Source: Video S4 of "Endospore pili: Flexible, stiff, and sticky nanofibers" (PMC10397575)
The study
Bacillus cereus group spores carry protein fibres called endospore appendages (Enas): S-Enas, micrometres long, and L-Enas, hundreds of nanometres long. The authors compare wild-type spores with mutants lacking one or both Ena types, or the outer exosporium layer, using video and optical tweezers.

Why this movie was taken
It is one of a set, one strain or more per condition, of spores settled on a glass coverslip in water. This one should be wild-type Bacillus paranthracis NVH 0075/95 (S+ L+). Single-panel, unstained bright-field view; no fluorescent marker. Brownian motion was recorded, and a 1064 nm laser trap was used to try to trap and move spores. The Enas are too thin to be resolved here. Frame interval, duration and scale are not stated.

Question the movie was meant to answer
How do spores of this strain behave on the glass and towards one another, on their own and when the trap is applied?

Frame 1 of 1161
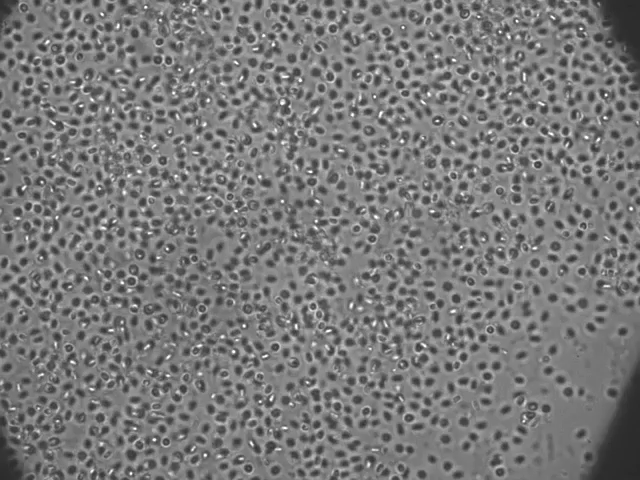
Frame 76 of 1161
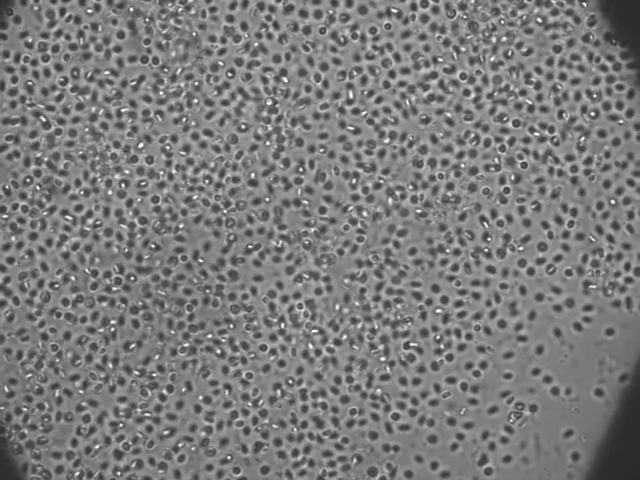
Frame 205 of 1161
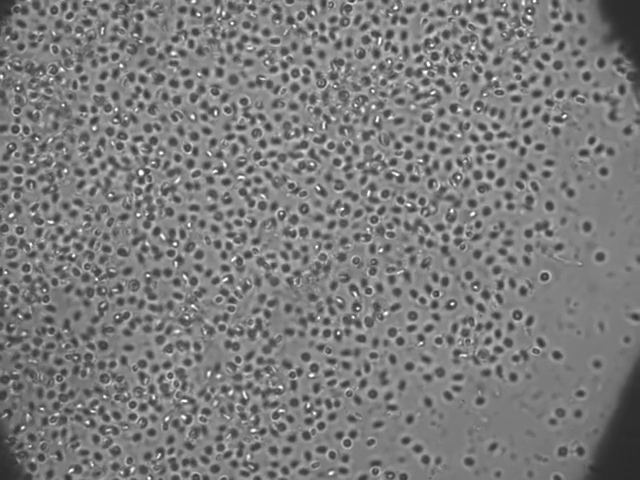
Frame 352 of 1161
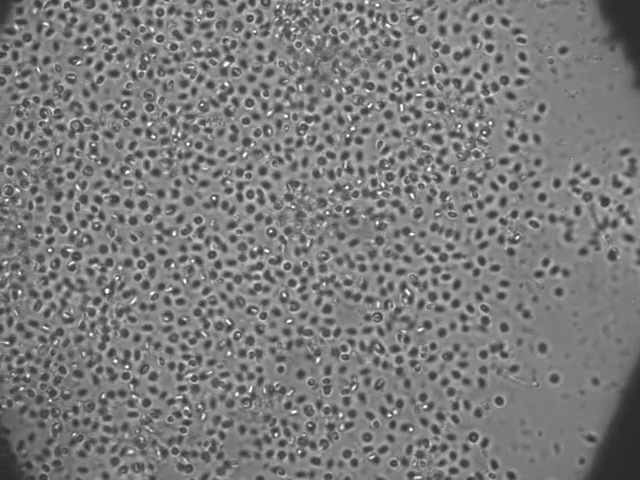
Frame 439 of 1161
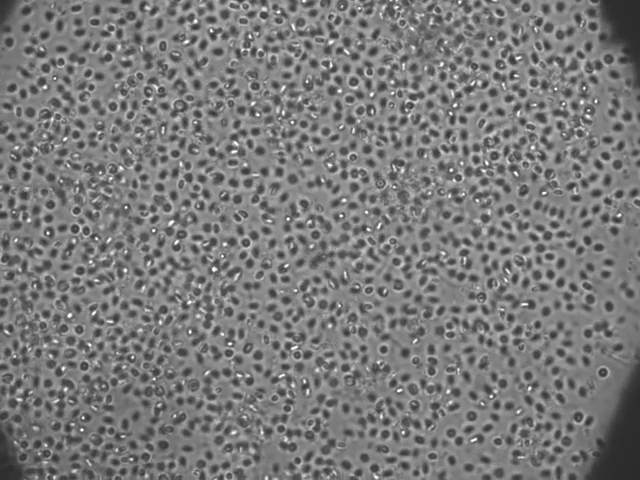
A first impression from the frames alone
Spores rock and flicker in place while their lateral position hardly changes, as if pinned at a point but free to tilt. In the frames, a typical spore strays only about 3-4% of a body length, its excursions barely grow between 8 and 40 frames, and isolated spores are as still as crowded ones. Yet bright slivers and rings change shape and brightness in place. A free particle near a wall should show lateral excursions that keep growing, and a spore glued over a broad patch should hardly tilt. My inference is a small or hinge-like contact, through one or a few Enas or a flexible exosporium contact. The lateral confinement is well supported; the hinge is a guess, because slight height or focus changes could also cause the flicker.

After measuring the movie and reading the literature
Wild-type spores jiggle in place on glass
In one movie, most wild-type spores moved less than a tenth of their length over 32 frames, more than spores with only the short fibres and less than spores with neither, but whether they rock on a hinge was not tested.

What could not be tested comes first. There is no height measurement, no bead or fixed-spore control, no known frame interval, and one movie per strain. Out-of-plane tilt was not measured, so the hinge is undecided.

The small sideways motion is real. In the two stage pauses, about 1,100 of 1,200 dark spores each could be followed, with a median excursion of 0.33-0.36 pixels, about 4% of body length. Over 32 frames, 87% of 1,143 and 90% of 1,121 tracked spores stayed within 0.6 pixels. Isolated spores moved about as little as crowded ones.

The growth with time is less clear than the first reader thought. The median squared displacement levels off, but the mean keeps rising. The median also levels off in the spores lacking both fibres, which move far more, and so does their in-plane angle. In such short windows the shape of these curves does not prove tethering, and I withdraw it as proof.

The flicker is also real and mostly independent between spores, so lamp or focus changes are not its main cause. It does not go with stillness: flicker rises with sideways motion, and bright blobs move about twice as far as dark spores. The picture of strong flicker in pinned spores therefore partly joins two populations.

The sister movies give an amplitude ranking. Strain identity comes from file order. At similar spore size, L-Ena-only spores moved 0.07 pixels at rest and 0.14-0.15 with the stage moving; wild type 0.29-0.34; spores with neither fibre 0.65-0.74. Two results complicate this. Spores without exosporium were very still in the first 13 frames although the paper counts 21% immobilised, and S-Ena-only spores matched wild type in relative amplitude although it counts 35% against 71%. Amplitude is not a simple measure of attachment.

I still favour a compliant attachment for most spores in this movie, at about 60%, mainly because the authors' trap could move but not remove them. They called these spores 'tethered but not immobilized', so the idea is theirs. Which fibre, how many, and whether the link is to glass or neighbours are untested. I give 20% to the idea that S-Enas loosen the hold.

Fig. 3 and Fig. S3 show no jiggle analysis; other main figures and the combined PDF were not opened. The nearest known analysis is confined Brownian motion of tethered bacteria on glass (PMC5491521). What remains new is a strain ranking of unforced jiggle, from single movies.

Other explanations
1. Hinge or single-point contact, free to tilt: about 15%. For: angle and brightness do fluctuate. Against: flicker and lateral motion rise together. The in-plane angle levels off at 5.4 degrees, but this is not decisive because S-L- also levels off. Out-of-plane tilt is untested.
2. Slow or partly hindered diffusion seen in a short window, without tethers: about 20%. For: mean MSD keeps growing; the same levelling of the median occurs in S-L-; frame interval unknown. Against: small amplitude beside S-L- and the paper's trap result.
3. Caging or linkage by neighbours as main cause: about 20%. For: displacement correlation 0.09-0.12 at 6-20 px, though overlap may contribute (up to 0.055 in mmc4); paper calls aggregates gel-like. Against: isolated spores no freer.
4. Surface attraction or exosporium flexibility without Enas: not excluded; S-L- also has a still subset (25th percentile about 0.3 px). It overlaps with compliant attachment.
5. Focus, lamp or tracking noise as main cause: about 5%. Against: common mode 1-3% in dark spores; stillest 5% give 0.12 px; S-L+ at rest gives 0.07 px with the same tracker at a lower detection threshold.

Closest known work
PMC10397575 (source, passages read): names wild-type spores tethered from trap pulling; no passive amplitude or angle measurement in the passages read. 
PMC5491521 (passages read), the nearest known analysis: bacteria on glass show confined Brownian motion through multiple reversible elastic tethers, MSD exponent well below 1; differs in species, smaller amplitudes (17-25 nm for two S. aureus strains), no spores or Enas. 
PMC12628813 (passages read): same spore strains in bulk adhesion, repeats the trap-based tether reading; wild type and bald spores adhere equally to glass; no Brownian analysis in passages read. 
PMC13028879 (not opened, search only): Brownian vibrations of bacteria on glass under shear. 
Left as new: only the unforced amplitude ranking of spore strains, from one movie each.

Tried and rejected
Median MSD plateau as proof of confinement: withdrawn, because S-L- shows it too. Quartile MSD curves: sorted by excursion in the same window, so low quartiles are selected to look confined; not used as proof. In-plane angle plateau as proof against a swivel: withdrawn for the same reason. Brightness autocorrelation as proof of bounded flicker: withdrawn. Brightness-position coupling: R2 0.23 versus 0.15-0.18 shuffled in wild type, 0.52 versus 0.29 in mmc4, not discriminating. Field-wide flicker: rejected as main cause. Strict bright-sliver threshold left 1 of 14 tracks; replaced. Phase correlation found no rest in mmc3 and may lock on fixed dust in mmc6 and mmc7. Tracker failed on mmc7 and on one mmc4 window. A check gave no output and a check failed.

